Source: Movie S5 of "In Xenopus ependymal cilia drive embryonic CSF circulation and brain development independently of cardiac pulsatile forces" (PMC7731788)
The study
The authors use optical coherence tomography (OCT), a label-free cross-sectional imaging method, to look inside the brain ventricles of living Xenopus tropicalis tadpoles. They ask how the ventricles form and what, if anything, moves the cerebrospinal fluid (CSF) in them, testing the roles of the heart and of cilia.

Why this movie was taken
It is part of the basic description of late, stage 49 tadpoles. The animal is embedded in agarose and polystyrene microbeads are injected into the third ventricle as tracers of the fluid; no cilia-blocking drug or heart removal is mentioned for this movie. Single greyscale panel, mid-sagittal plane; brightness is scattered light, with no fluorescent marker. Labels: 3rd-V, third ventricle (left); M-V, midbrain ventricle; 4th-V, fourth ventricle (right). The open white arrows are fixed author annotations. The number at top right appears to be a frame counter (0 to 299). Caption gives 30 fps; whether this is also the recording rate is not stated. Scale bar 50 µm.

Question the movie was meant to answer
Do the beads move within and between these three ventricles, and if so, where and in what direction?

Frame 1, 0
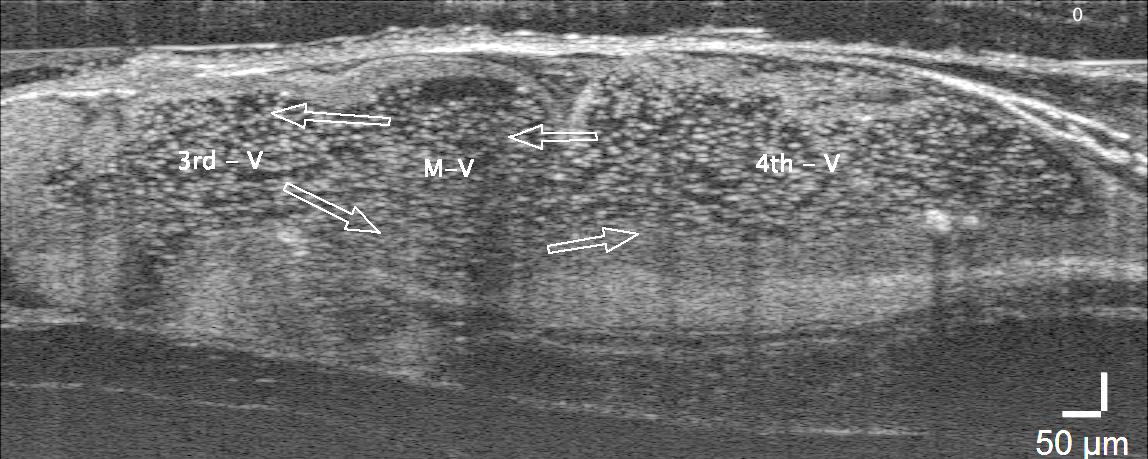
The brain ventricles of this stage 49 tadpole form one continuous fluid space, running from the third ventricle at the head end through the midbrain ventricle to the fourth ventricle in the hindbrain. Neuroepithelium and ependyma line this space, and a fold of roof tissue dips between midbrain and hindbrain, narrowing the passage without closing it in this plane. In other vertebrates the choroid plexuses secrete much of the CSF, ependymal cilia drive directed flow along the walls, and the heartbeat adds a back-and-forth pulsation. The beads have no motility of their own, so any sustained drift should report the fluid. With heart and cilia both presumably intact, this movie can map flow but cannot by itself assign its cause.

Beads injected into the third ventricle already crowd all three chambers, including both sides of the fold, so the cavities communicate. Injection pressure, CSF flow or both could have spread them. A pocket under the midbrain roof holds few beads, perhaps because it is poorly exchanged or is separate from the lumen. Beads fade toward the floor, where weaker OCT signal at depth could mimic depletion. The authors' arrows propose headward flow near the roof and tailward return near the floor; a single frame cannot test that loop.

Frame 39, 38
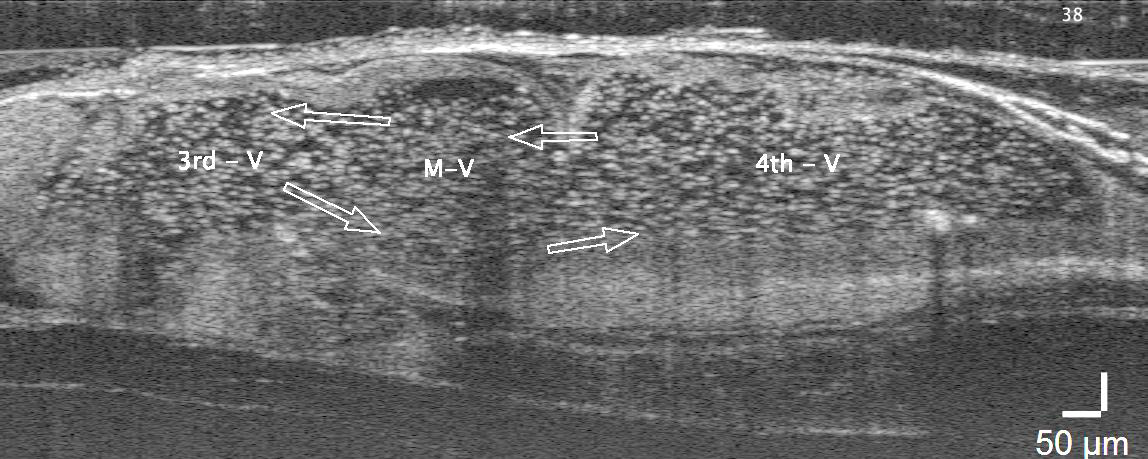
The CSF already runs as an ordered, two-way circulation through all three ventricles, while walls, fold and floor landmarks stay almost in place. Along the hindbrain floor it carries beads tailward at about 3 µm per frame. It rises at the rear of the fourth ventricle and returns headward beneath the thickened roof at 5–6 µm per frame. Under the tip of the fold, fluid passes headward into the midbrain ventricle and on along the roof into the third ventricle (about 3.5 µm per frame), while the deeper layer runs tailward at 3–6 µm per frame. Opposed layers let fluid leave and re-enter each chamber, so none fills or empties. The authors' headward roof and tailward floor arrows are both borne out.

If recording was at 30 fps, these are roughly 90–180 µm/s, far beyond Brownian drift. Steady direction and fast layers near the walls suit ependymal cilia, which this movie does not show. Beneath the midbrain roof, the bead-poor pocket takes no visible part.

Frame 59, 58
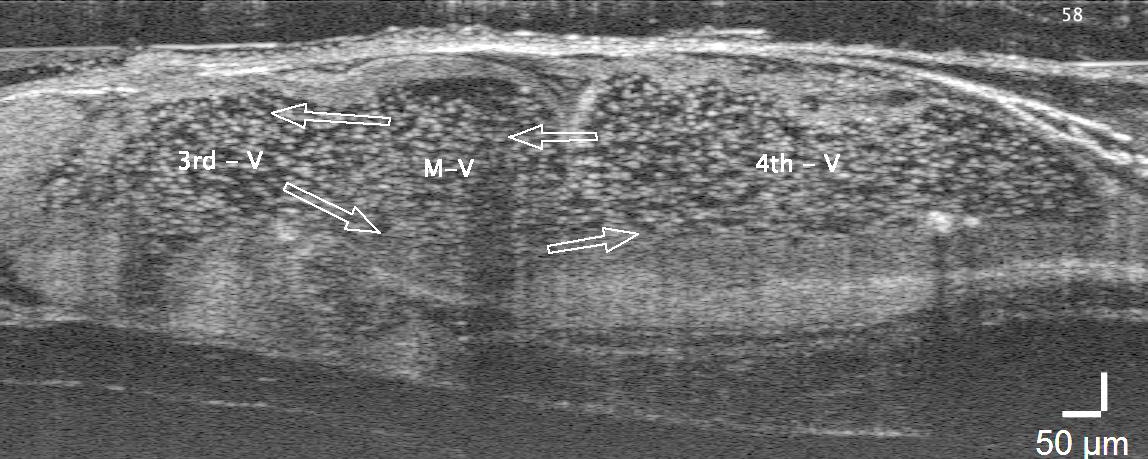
The CSF keeps the same circulation, with tailward flow along the fourth-ventricle floor and headward flow beneath its roof and under the fold, so steady transport rather than random stirring renews the bead groupings. Opposed streams explain why neither side of the fold gains or loses beads. The headward stream over the roof between midbrain and third ventricle also pulses: it ran fastest near clocks 16, 34 and 53, varying about 20% around its mean without reversing. If recording was at 30 fps, that 18-frame rhythm is about 100 per minute, plausible for a heartbeat added to a steadier drive.

Small openings in the thickened fourth-ventricle roof flicker from frame to frame while the tissue around them is steady. They are probably choroid plexus vessels with blood cells passing through. In Xenopus laevis this roof becomes a highly vascularised, ciliated plexus from about stage 43 (PMC3848805). From about clock 56 the brain begins to creep tailward. The midbrain pocket remains bead-poor.

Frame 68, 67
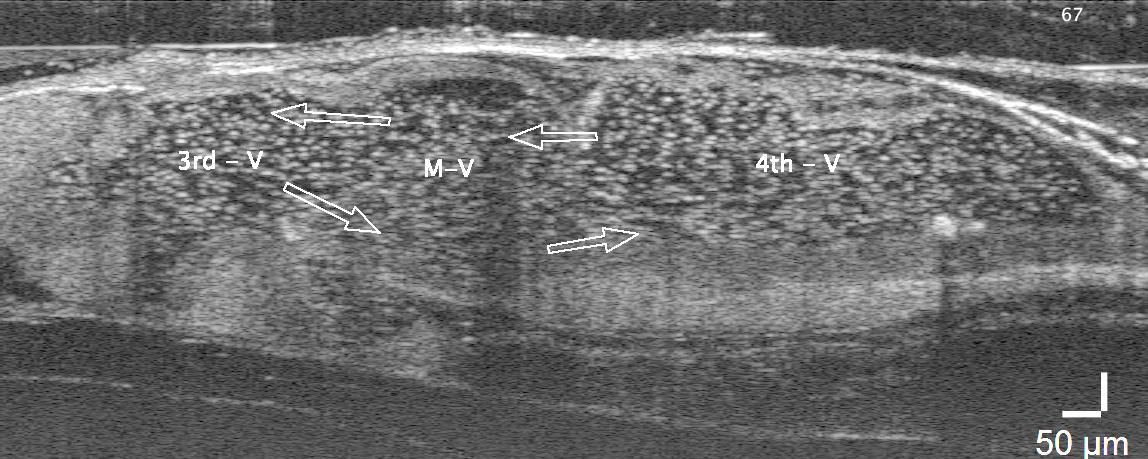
The whole brain slides tailward and slightly deeper, and the CSF responds to the push. The fold, the midbrain roof, the fourth-ventricle roof and the bright hindbrain-floor landmark all move together, the landmark reaching about 8 µm tailward and 6 µm deeper by clock 67. This is the first gross tissue movement in the movie. A slow build-up over some ten frames fits a muscle contraction or twitch better than a heartbeat.

Measured against the moving tissue, the headward stream over the roof between midbrain and third ventricle slows to about 2–3 µm per frame and almost stalls at 67, while the fourth-ventricle floor stream keeps running tailward. Brain movement can therefore briefly modulate the circulation without replacing it. All three ventricles stay evenly loaded with beads.

The openings in the fourth-ventricle roof move with the tissue and continue to flicker, so their changing visibility need not mean altered blood flow.

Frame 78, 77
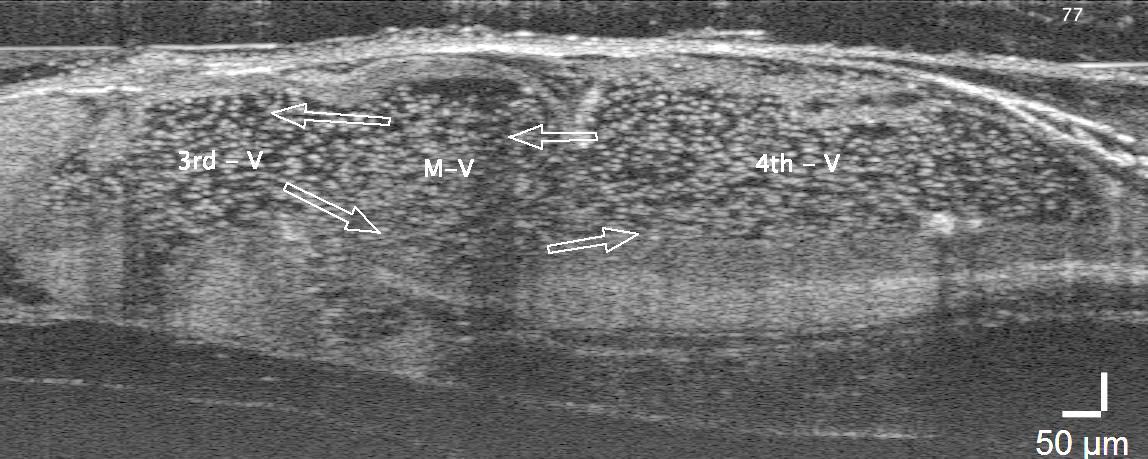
The brain reaches the end of its slide and begins to relax, and the CSF rebounds with it. Displacement peaks at clock 69, about 11 µm tailward and 9 µm deeper at the hindbrain-floor landmark, then declines smoothly; about 5 µm remains at 77. A rise of about 13 frames followed by slow elastic recovery fits a brief contraction of the body or throat, and is too long for a single heartbeat if recording was at 30 fps.

As the tissue turns headward, the roof stream between midbrain and third ventricle, almost stalled at 67, surges headward at more than twice its usual speed at 70–71 and is back near normal by 72–74. The fourth-ventricle floor stream slows slightly but stays tailward. The circulation thus survives the disturbance with its directions intact, which argues that the twitch is not what drives it. All chambers remain loaded and the midbrain pocket stays bead-poor.

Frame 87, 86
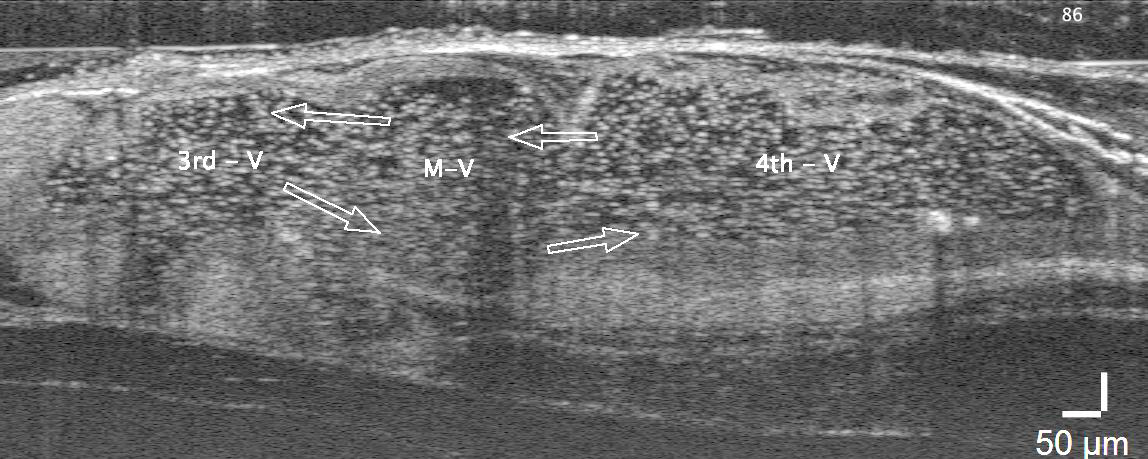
The brain continues to settle while CSF keeps circulating in its usual directions. The hindbrain-floor landmark drifts back from about 5 to 2 µm off its resting position between clocks 77 and 86, a slow recoil with no second shift. Tissue this slow, a fraction of a micrometre per frame, cannot account for beads travelling several micrometres per frame.

In the fourth ventricle, fluid runs tailward along the floor at about 2.5 µm per frame, rises at the rear, returns headward under the choroid plexus and plunges toward the floor in front of it at about 5 µm per frame. Part of the return continues under the fold into the midbrain ventricle. Fast turnover under the roof therefore reflects a moving stream, which quickly replaces bead-poor fluid there.

The plexus openings still vary from frame to frame while the tissue around them recoils smoothly, as expected if blood cells pass through them. The bead supply stays balanced in all chambers.

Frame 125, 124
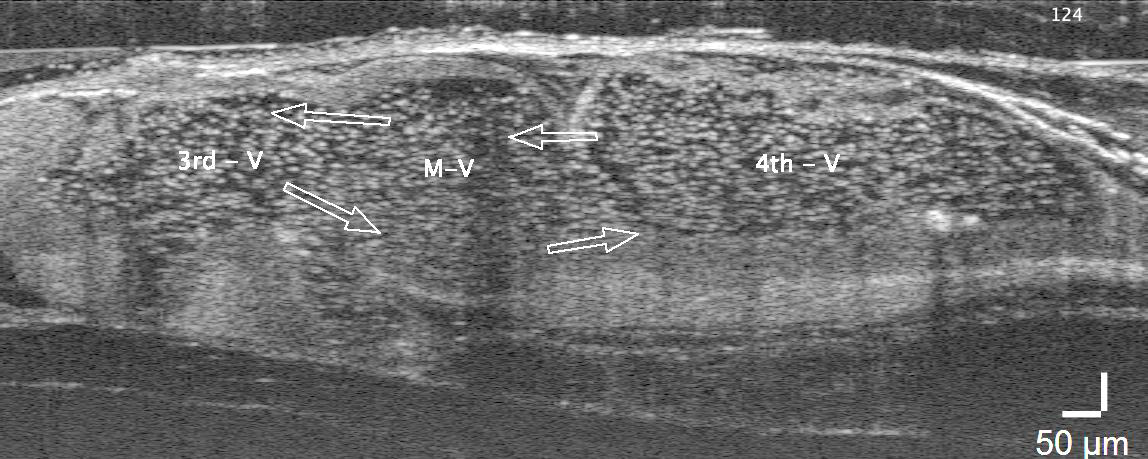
The tailward limb shows clearly: a bead-poor gap in the lower fourth ventricle rides tailward by about 45 µm between clocks 86 and 99. The bead pattern around it moves tailward too, at 3–3.5 µm per frame. The gap is therefore carried by the floor stream. The matching headward limb runs beneath the choroid plexus, and single beads can be followed headward under the fold from the hindbrain into the midbrain ventricle, taking tens of frames.

The brain is back at rest by about 92 and stays within a micrometre to 124, so the whole stretch is circulation without gross tissue motion. Against this quiet background the roof stream between midbrain and third ventricle again runs fastest at 89 and 107, keeping its 18-frame spacing. Such a pulse without visible brain displacement suits the heartbeat. Flow never reverses, so it only modulates a steady drive. The plexus openings keep flickering over still tissue, most simply through passing blood cells.

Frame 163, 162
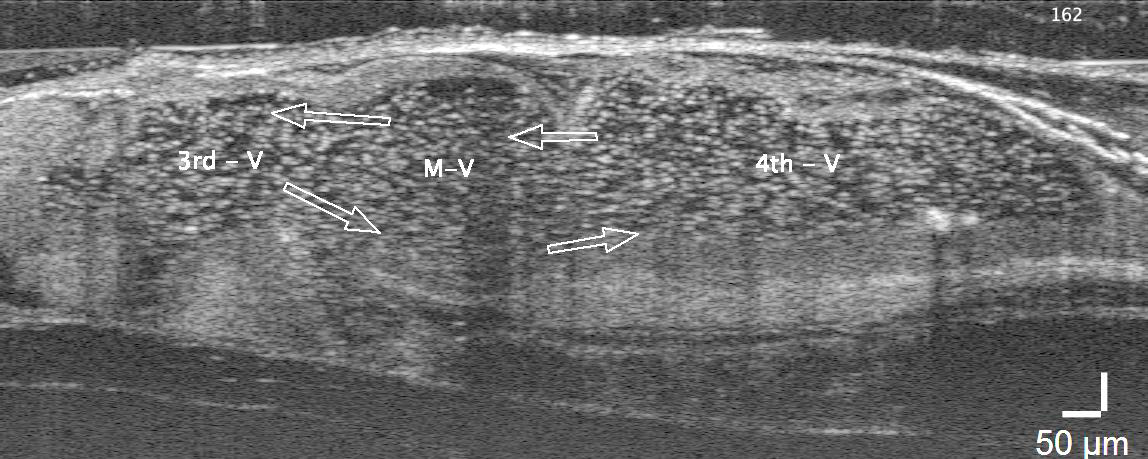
The CSF circulates steadily past a brain at rest, and the fourth ventricle shows two counter-turning cells. The larger one runs tailward on the floor, up at the rear and headward under the choroid plexus. The smaller one lies between the fold and the plexus, rising along the fold, passing tailward under the roof and turning down. The two meet just in front of the plexus and drive fluid toward the floor at about 5 µm per frame. Gaps appearing there are quickly refilled because beads are swept through, rather than because fluid leaves the wall.

Opposed cells were also described in the hindbrain of younger Xenopus tropicalis (PMC6470164), so local cilia polarity or the roof's shape probably sets them.

No tissue shift accompanies 124 or 162; landmarks hold to within about a micrometre. The roof stream ahead of the midbrain runs fastest at 126 and 144, so the 18–19-frame rhythm belongs to the fluid. The midbrain pocket stays bead-poor.

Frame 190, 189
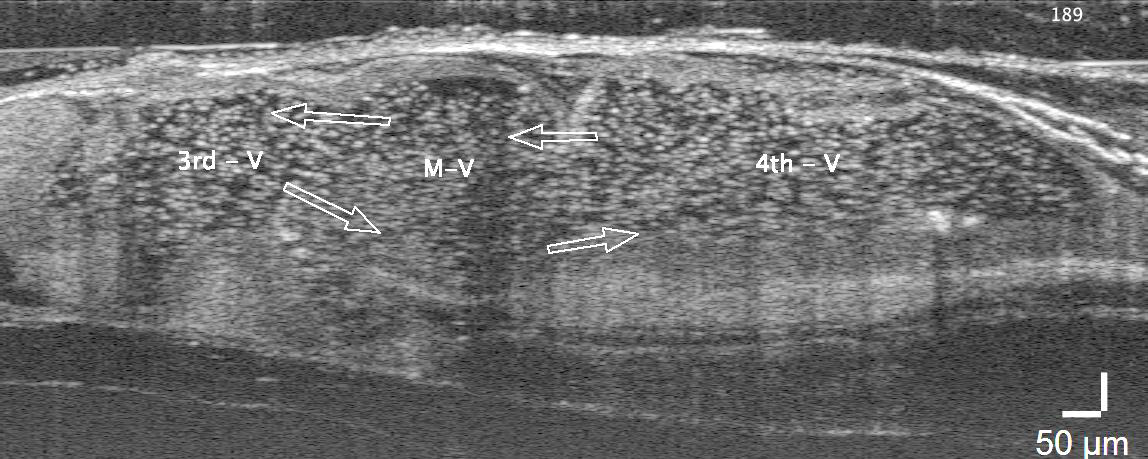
The CSF keeps the same circulation beside an almost motionless brain. Over the hindbrain floor the bead pattern, gaps included, travels tailward at about 3 µm per frame, so a gap seen at one moment is displaced or refilled by the next. Headward flow continues under the choroid plexus, beneath the fold and along the roof into the third ventricle. Steady throughput in both limbs explains why the overall picture barely changes.

The headward roof stream runs fastest near clocks 163 and 181, again 18 frames apart. The pulse is a change in fluid speed of about a fifth; the brain itself shifts no more than a micrometre or so. At 30 fps it would be near 100 per minute, close to the 110–140 beats per minute reported for Xenopus tropicalis (PMC5307353), so the heart is the likely source, though it is not in view.

The bead-free midbrain pocket shrinks by about a fifth toward 189, through a small change of plane or beads entering its edge.

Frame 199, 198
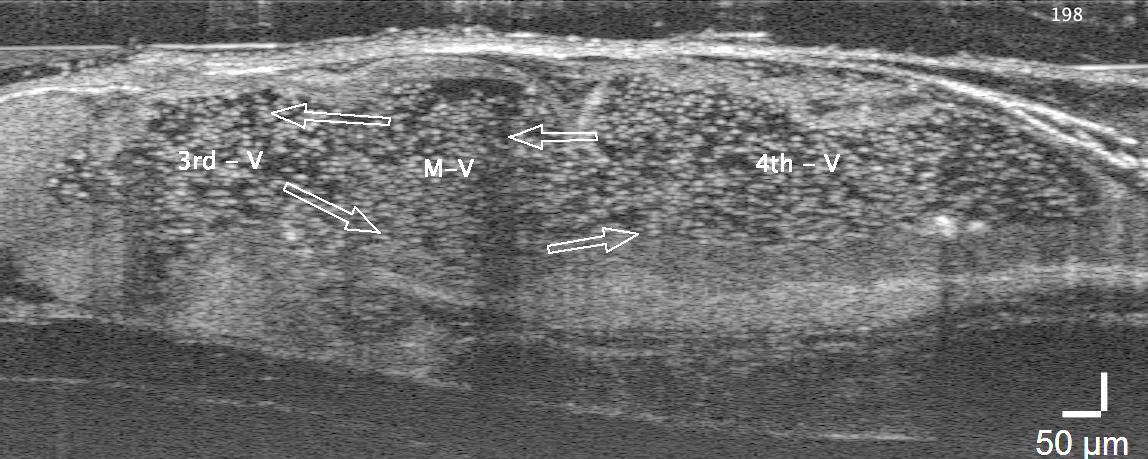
The brain makes the same movement it made 131 frames earlier. The hindbrain-floor landmark starts to slide at about clock 190, has moved 3 µm by 194 and more than 7 µm tailward and 6 µm deeper by 198. The fold, midbrain roof and fourth-ventricle roof go with it. Direction, build-up and size match the slide around 67, so one motor act is probably repeating. If recording was at 30 fps, one every 4.4 s is far too rare for the heart; a body twitch or throat movement fits better.

The fluid also answers in the same way. Relative to the tissue, the headward stream over the roof ahead of the midbrain drops to about a third of its usual speed at 198, while the fourth-ventricle floor stream keeps running tailward. The push therefore disturbs an established circulation. Flow along the floor and beneath the choroid plexus was under way before the slide began, so the slide is not its source.

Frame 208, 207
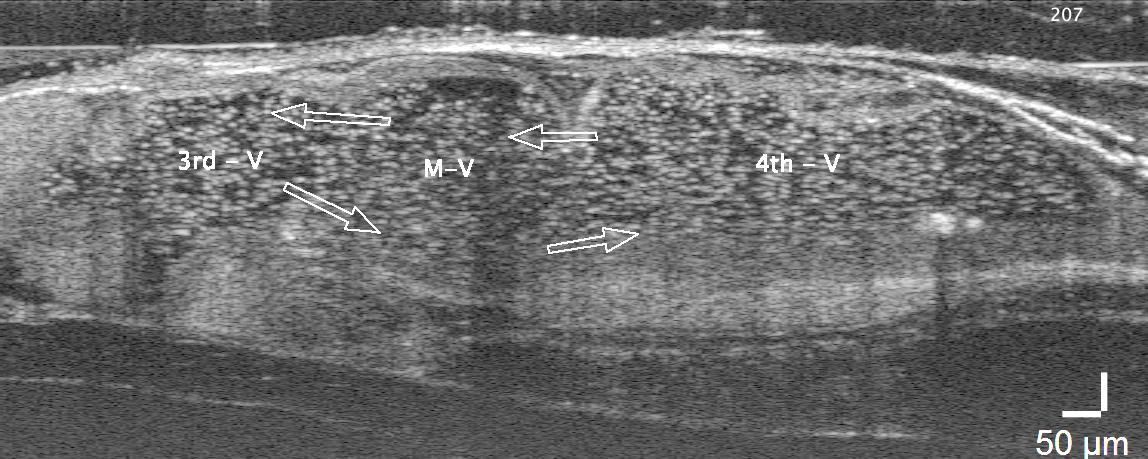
The brain passes its furthest point and relaxes, and the CSF rebounds as it did before. Displacement peaks at clocks 200–201, about 10 µm tailward and 9 µm deeper at the hindbrain-floor landmark, then falls at once; some 5 µm remain at 207. This repeats the course seen at 69–77, which supports one stereotyped contraction followed by elastic recovery.

As the tissue turns back, the headward stream over the roof ahead of the midbrain jumps at 202 to about twice its usual speed and is near normal again by 203–205. Recoil thus pumps fluid headward briefly, but floor flow stays tailward and flow beneath the choroid plexus stays headward throughout.

Beads there move 5–6 µm between frames, about one neighbour spacing, which makes them hard to match by eye; comparing the whole pattern still gives one consistent direction. Bead loading stays balanced and the midbrain pocket remains nearly empty.

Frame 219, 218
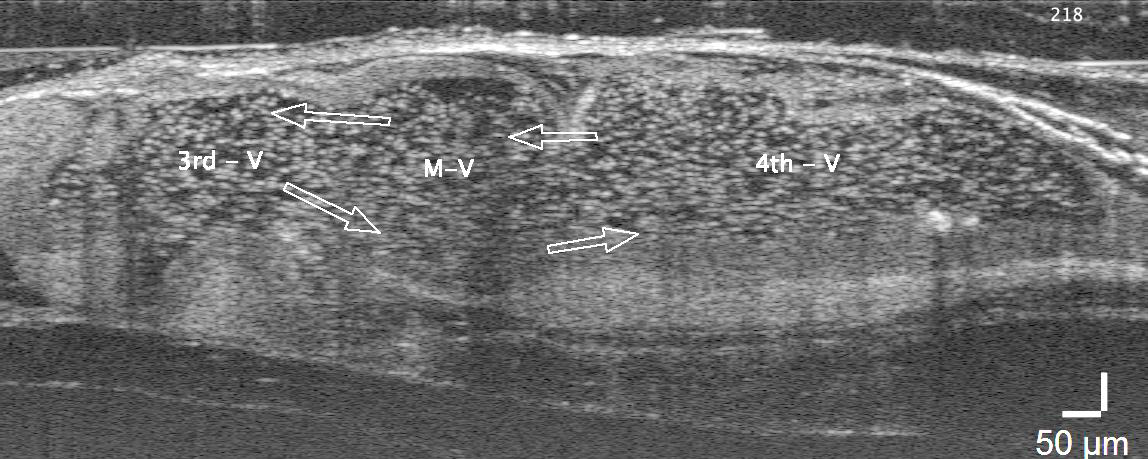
The brain finishes settling while CSF circulation continues unchanged. The hindbrain-floor landmark drifts back from about 5 µm to within a micrometre of rest between clocks 207 and 218; this headward drift is the tail of the recovery. It is far slower than the beads, which run tailward along the floor at about 2.5 µm per frame and headward beneath the choroid plexus at about 6 µm per frame.

Curved bead rows under the front of the roof at 218 lie where the flow really is curved. Between fold and plexus a small cell rises along the fold, passes tailward under the roof and turns down, beside the main cell that comes headward beneath the plexus. The rows therefore probably trace its streamlines, although one arrangement of beads alone would not prove it.

The pulse in the roof stream ahead of the midbrain is back, with a maximum at 218. All chambers stay loaded and the midbrain pocket remains bead-poor.

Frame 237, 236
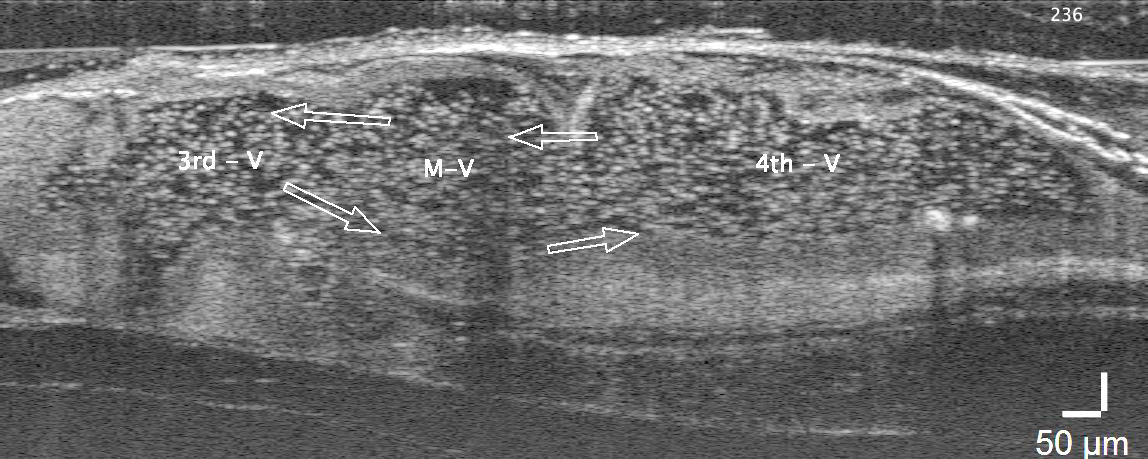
The floor stream again carries its bead-poor gaps tailward. Between clocks 224 and 230 the bead pattern in the lower fourth ventricle, gap included, moves about 3.4 µm per frame, some 20 µm in all, beside a fixed floor landmark. Neighbouring beads move with it, so transport explains it better than unrelated gaps in succession. At the same time fluid returns headward under the choroid plexus and passes beneath the fold, completing the opposed limbs.

Curved bead rows reappear under the front of the roof at 224 and 236, in the same place as at 218. They fit the small cell that turns between fold and plexus, up along the fold and down in front of the plexus.

The brain is at rest to within a micrometre by 224, and no tissue shift accompanies 236. The headward roof stream ahead of the midbrain runs fastest at 218 and 236, keeping its rhythm over still tissue, as a heartbeat would.

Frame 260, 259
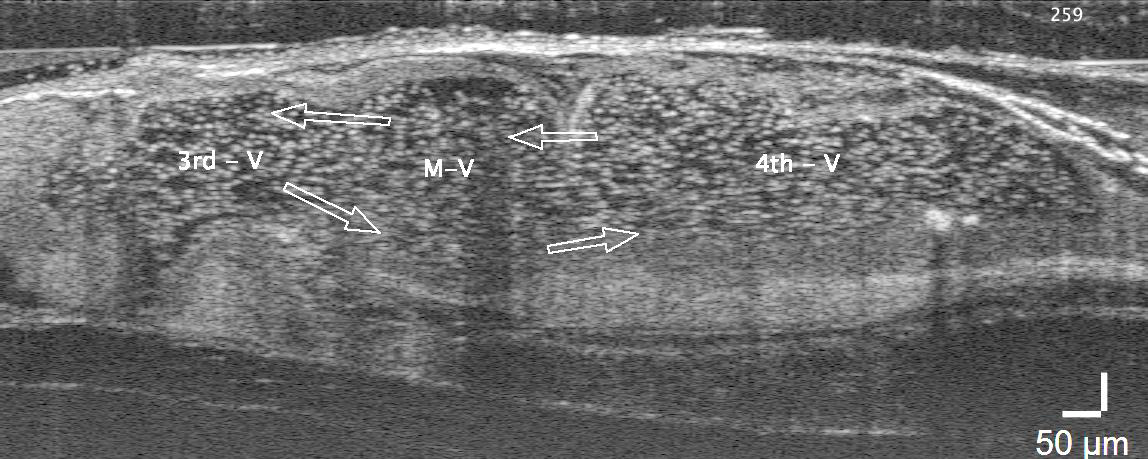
The CSF circulates steadily beside a resting brain. In the lower fourth ventricle the bead pattern keeps moving tailward at about 3.4 µm per frame, even where dark patches seem to recur at one place at clocks 240, 251 and 255. The patches are probably successive gaps passing a fixed spot, partly deepened by a stationary shadow in the tissue there; they do not mark stagnant fluid. Headward flow continues beneath the choroid plexus at 5 µm per frame and along the roof into the third ventricle.

The roof stream ahead of the midbrain reaches its next maximum at 255, 19 frames after 236, and never reverses. No tissue shift accompanies 259: floor landmark, fold and roof all stay within a micrometre of rest. Loss of the plexus openings at that moment is therefore their usual flicker, most simply blood cells filling them. All three ventricles stay evenly loaded and the midbrain pocket remains bead-poor.

